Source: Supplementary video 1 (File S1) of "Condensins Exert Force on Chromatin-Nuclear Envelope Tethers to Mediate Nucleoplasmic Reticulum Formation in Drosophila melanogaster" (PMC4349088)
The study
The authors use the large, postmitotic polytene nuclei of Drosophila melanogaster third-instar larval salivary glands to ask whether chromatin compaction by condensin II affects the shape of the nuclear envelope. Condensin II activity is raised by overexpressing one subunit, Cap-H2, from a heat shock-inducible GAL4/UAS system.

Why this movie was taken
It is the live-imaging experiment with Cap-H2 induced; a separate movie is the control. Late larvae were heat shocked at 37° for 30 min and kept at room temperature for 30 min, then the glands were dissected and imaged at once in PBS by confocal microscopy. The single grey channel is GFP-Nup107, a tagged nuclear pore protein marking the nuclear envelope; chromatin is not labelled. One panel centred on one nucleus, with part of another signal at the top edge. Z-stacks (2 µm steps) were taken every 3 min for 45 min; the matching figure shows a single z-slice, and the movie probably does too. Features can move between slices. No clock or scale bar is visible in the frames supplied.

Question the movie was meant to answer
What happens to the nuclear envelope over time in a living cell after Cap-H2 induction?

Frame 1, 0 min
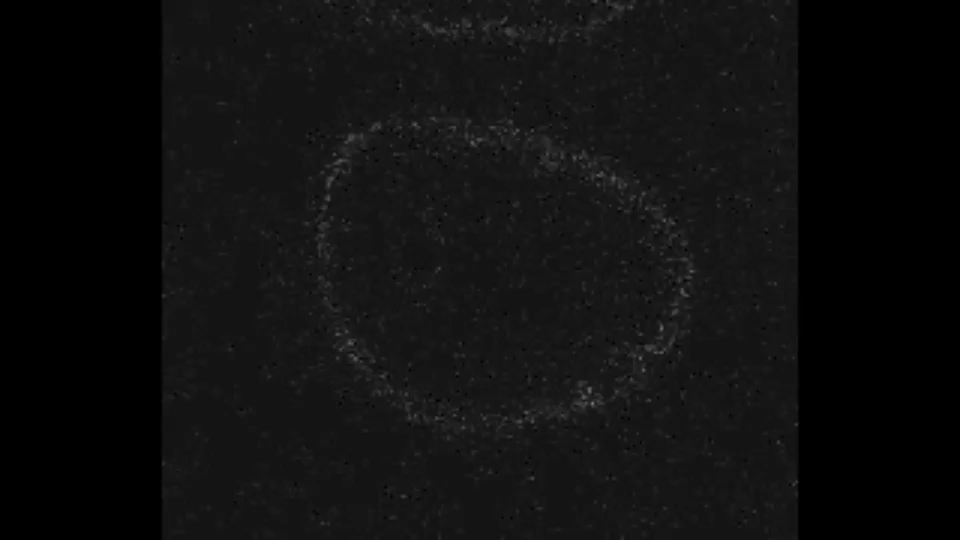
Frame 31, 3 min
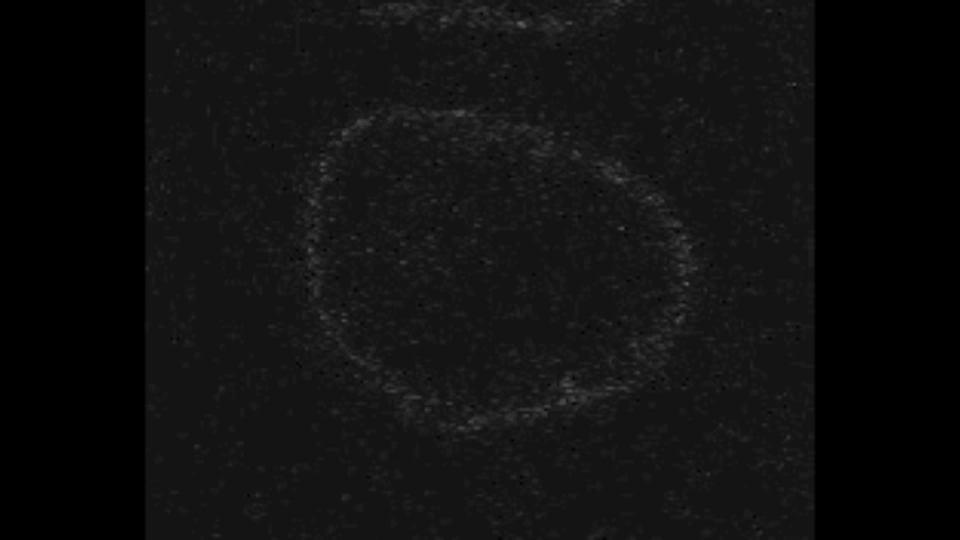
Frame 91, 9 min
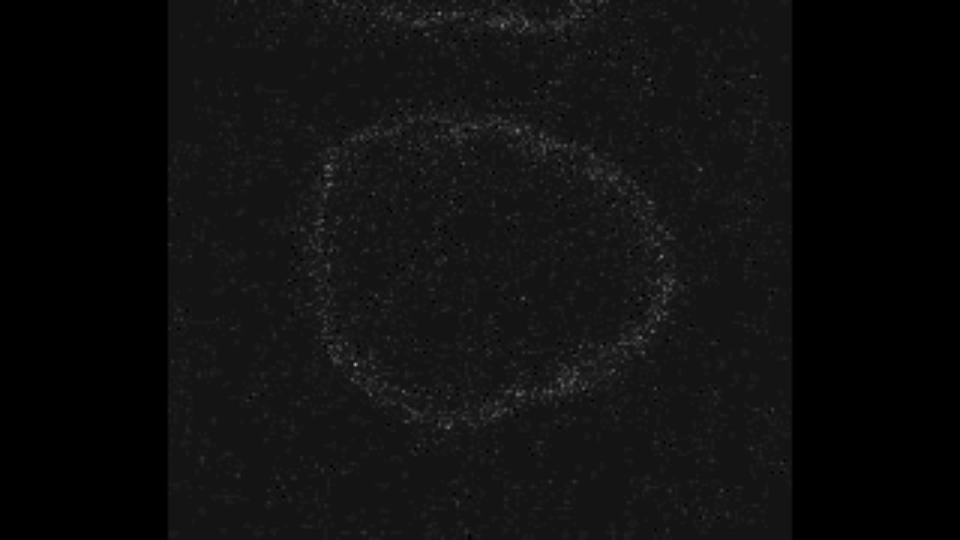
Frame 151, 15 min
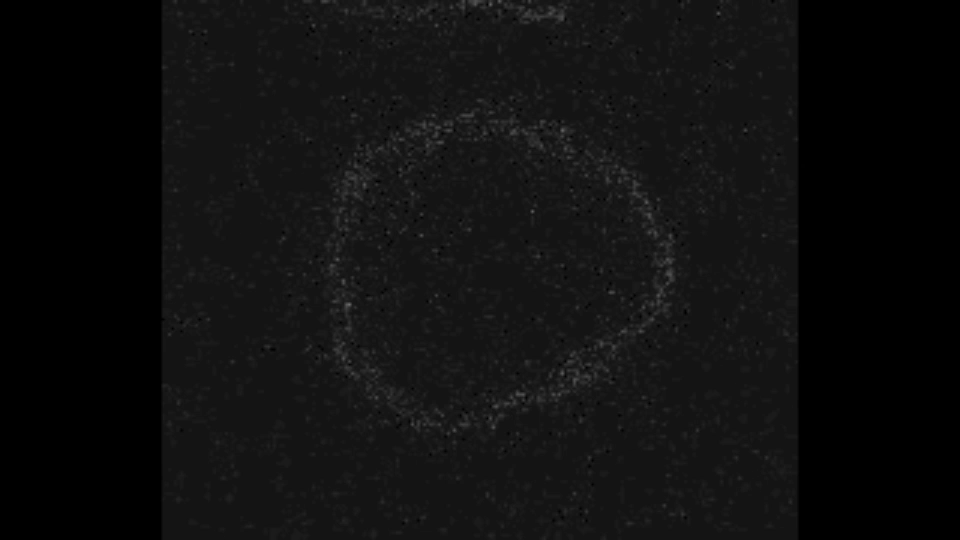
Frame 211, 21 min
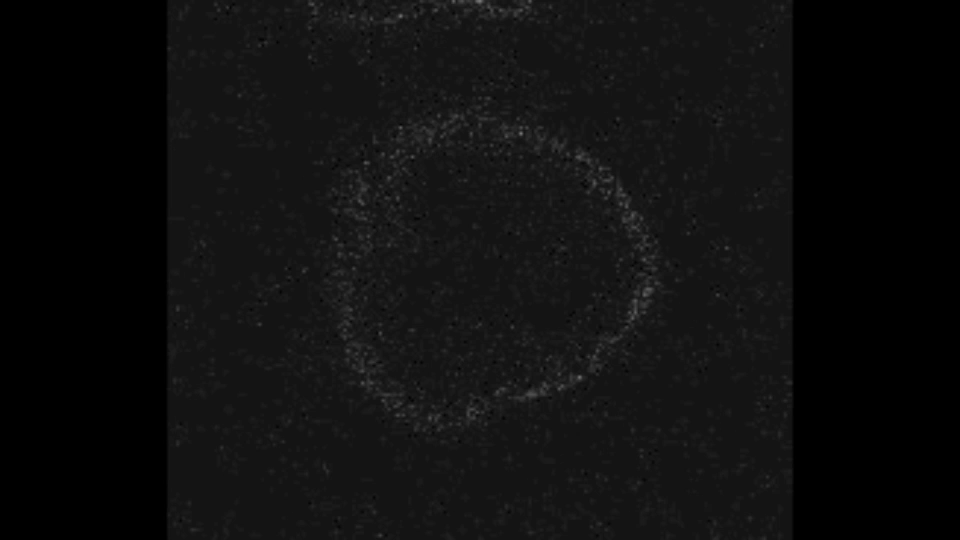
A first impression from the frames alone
A bright Nup107 patch on a flattened stretch marks the site of the first fold about 25 min ahead. Frames: a compact Nup107 patch sits beside a shallow flattening at 0 min and is seen there repeatedly until 18 min. It is not evident at 21-24 min. A dent with a Nup107 spot at its tip appears at about the same place on the rim at 27 min and stays until 45 min. Inference: the envelope may not fold at random. A small existing wrinkle, a lamina-poor stretch or a strong chromosome contact could set where it gives way. The gap at 21-24 min means identity of patch and fold is not proven.

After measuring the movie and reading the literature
Bright envelope spot where a fold later appears
In one fly salivary gland nucleus, a tiny bright spot of nuclear pore protein is on the envelope from the first image, close to where the envelope later bends and buds inward, and the paper's own figure already puts an arrowhead there at the first and last time points.

Three tests the claim needs cannot be run: following the spot through z, imaging lamin or chromatin with it, and scoring early spots against later folds in many nuclei. What follows describes one induced nucleus.

The spot is real. The movie has 16 independent images. Along the traced rim, one place on the lower-right flank is 1.4 to 1.65 times the typical rim in 7 of 7 images from 0 to 18 min, and the brightest point in 6 of them. Random rotation of the images almost never gives this (p=0.0002). It is lost at 21 and 24 min and a spot is back at 27 min. Early and late positions agree within about 1 um along the rim, but differ by about 13 degrees, 2 to 3 um, when angles are taken about another centre. 'About the same place' is fair; identity is not shown.

The fold is less clean. The traced rim turns concave from 27 to 36 min, but the trace may follow the bright bud, and the outer edge does not clearly deepen then. A shallow outer-edge dent lies somewhere on this flank from the start, though often not at the spot.

The likeliest reading is that the spot is already a small inward wrinkle or bud that leaves the slice for two images. Its signal sits inward of a smooth outline in the first three images, but not clearly at 12 and 18 min and outward at 9 min. The other induced movie starts with a ready-made loop, and the authors say that some invaginations had already formed and that features move between slices. Cause and membrane form are untested. A special anchoring site remains possible; the paper's tether experiments fit it.

It does not repeat: 0 of 2 other movies. In File S3 the loop fades while the rim moves in most elsewhere, at a stretch that was only fairly bright earlier. The control nucleus keeps a bright wrinkle with no reported bud, and its section grows by 12% while this one shrinks by a third. In this nucleus only 1 of 2 folds had an early spot.

The paper already marks the match: Figure 7 places arrowheads on this spot at 0 min and the bud at 45 min, as the location of the budding event at both times. The nearest other work opened, PMC10338514, describes focal inward pulling in prophase. What remains new is one detail from one nucleus: the spot lasts 18 min before the fold.

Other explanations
1. A special site (chromosome contact, lamina-poor stretch or pore cluster) present without a fold that sets where the envelope gives way (about 15%). For: position; the paper's tethered LacO array associates with NRs in 33% against 1.6% of nuclei, and progerin raises NR number. Against: no label here; the signal is already inward in the first three images; 1 of 2 folds in this nucleus had such a spot (the upper-left fold had none consistently).
2. Two unrelated structures before and after the gap (about 20%). For: absent at 21-24 min, angular shift of about 13 deg with one centre, case picked after the fact. Against: rim-fraction match; roughly 4% chance for one random position within +/-0.02.
3. Passive wrinkling from shrinkage or handling in PBS (about 10% as sole cause; likely contributor). For: induced nucleus section falls 389 to 265 um2; unheated control has persistent wrinkles. Against: the control section grows by about 12% (79,580 to 89,461 px), so PBS alone did not shrink that one nucleus. The control also lacked heat shock, so heat itself is not excluded.
4. Noise, repeated frames or scaling: excluded for the 0-18 min patch.

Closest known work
Nearest: PMC4349088 (source, opened): marks the site at 0 and 45 min and proposes chromatin contacts as focal points. Left as new: only that the spot is visible in 7 of 7 images to 18 min and lost for two, in one nucleus.
PMC10338514 (opened at passages): localised inward envelope invaginations linked to chromatin condensation in early prophase, first transient and later long-lived and unstable; same idea of focal inward pulling, but cycling cells near mitosis and no early pore spot in the passages read.
PMC5547041 (opened at passages): newly forming NR takes up nascent lamin and phospholipid at foci; same idea of local nucleation, different cells and markers.
PMC9243388 (opened at passages): review of pulling-in and pushing-in models, cites the source paper.
PMC4197639 (opened at passages): condensins and nuclear shape; suggests uneven anchor points.
PMC4490570, PMC13650492 (search listing only).

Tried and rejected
Noise or repeated-frame illusion: rejected. Panel rescaling as source of the coincidence: rejected by rim fraction, though angle depends on centre. Fitted inward offsets in um: too noisy, replaced by the shift of signal from a smooth outline, inward in 3 of 7 early images at the 5% level. That outline follows the dent at 30-36 min, so it is uninformative there. Dent onset at 27 min: seen in the traced rim, not in the outer edge. No flattening at 0 min, as I first wrote: withdrawn; evidence is mixed. Early spot at the second, upper-left fold: none consistent. File S3: the place of largest inward move (203 deg) was already fairly bright early (1.33x, 89th percentile), weakly in favour of a bright-site idea, while the brightest site, the loop, was not it (338 deg); the 46 px move may include a jump of the rim finder. Fig S6 for z: outline does not clearly match.

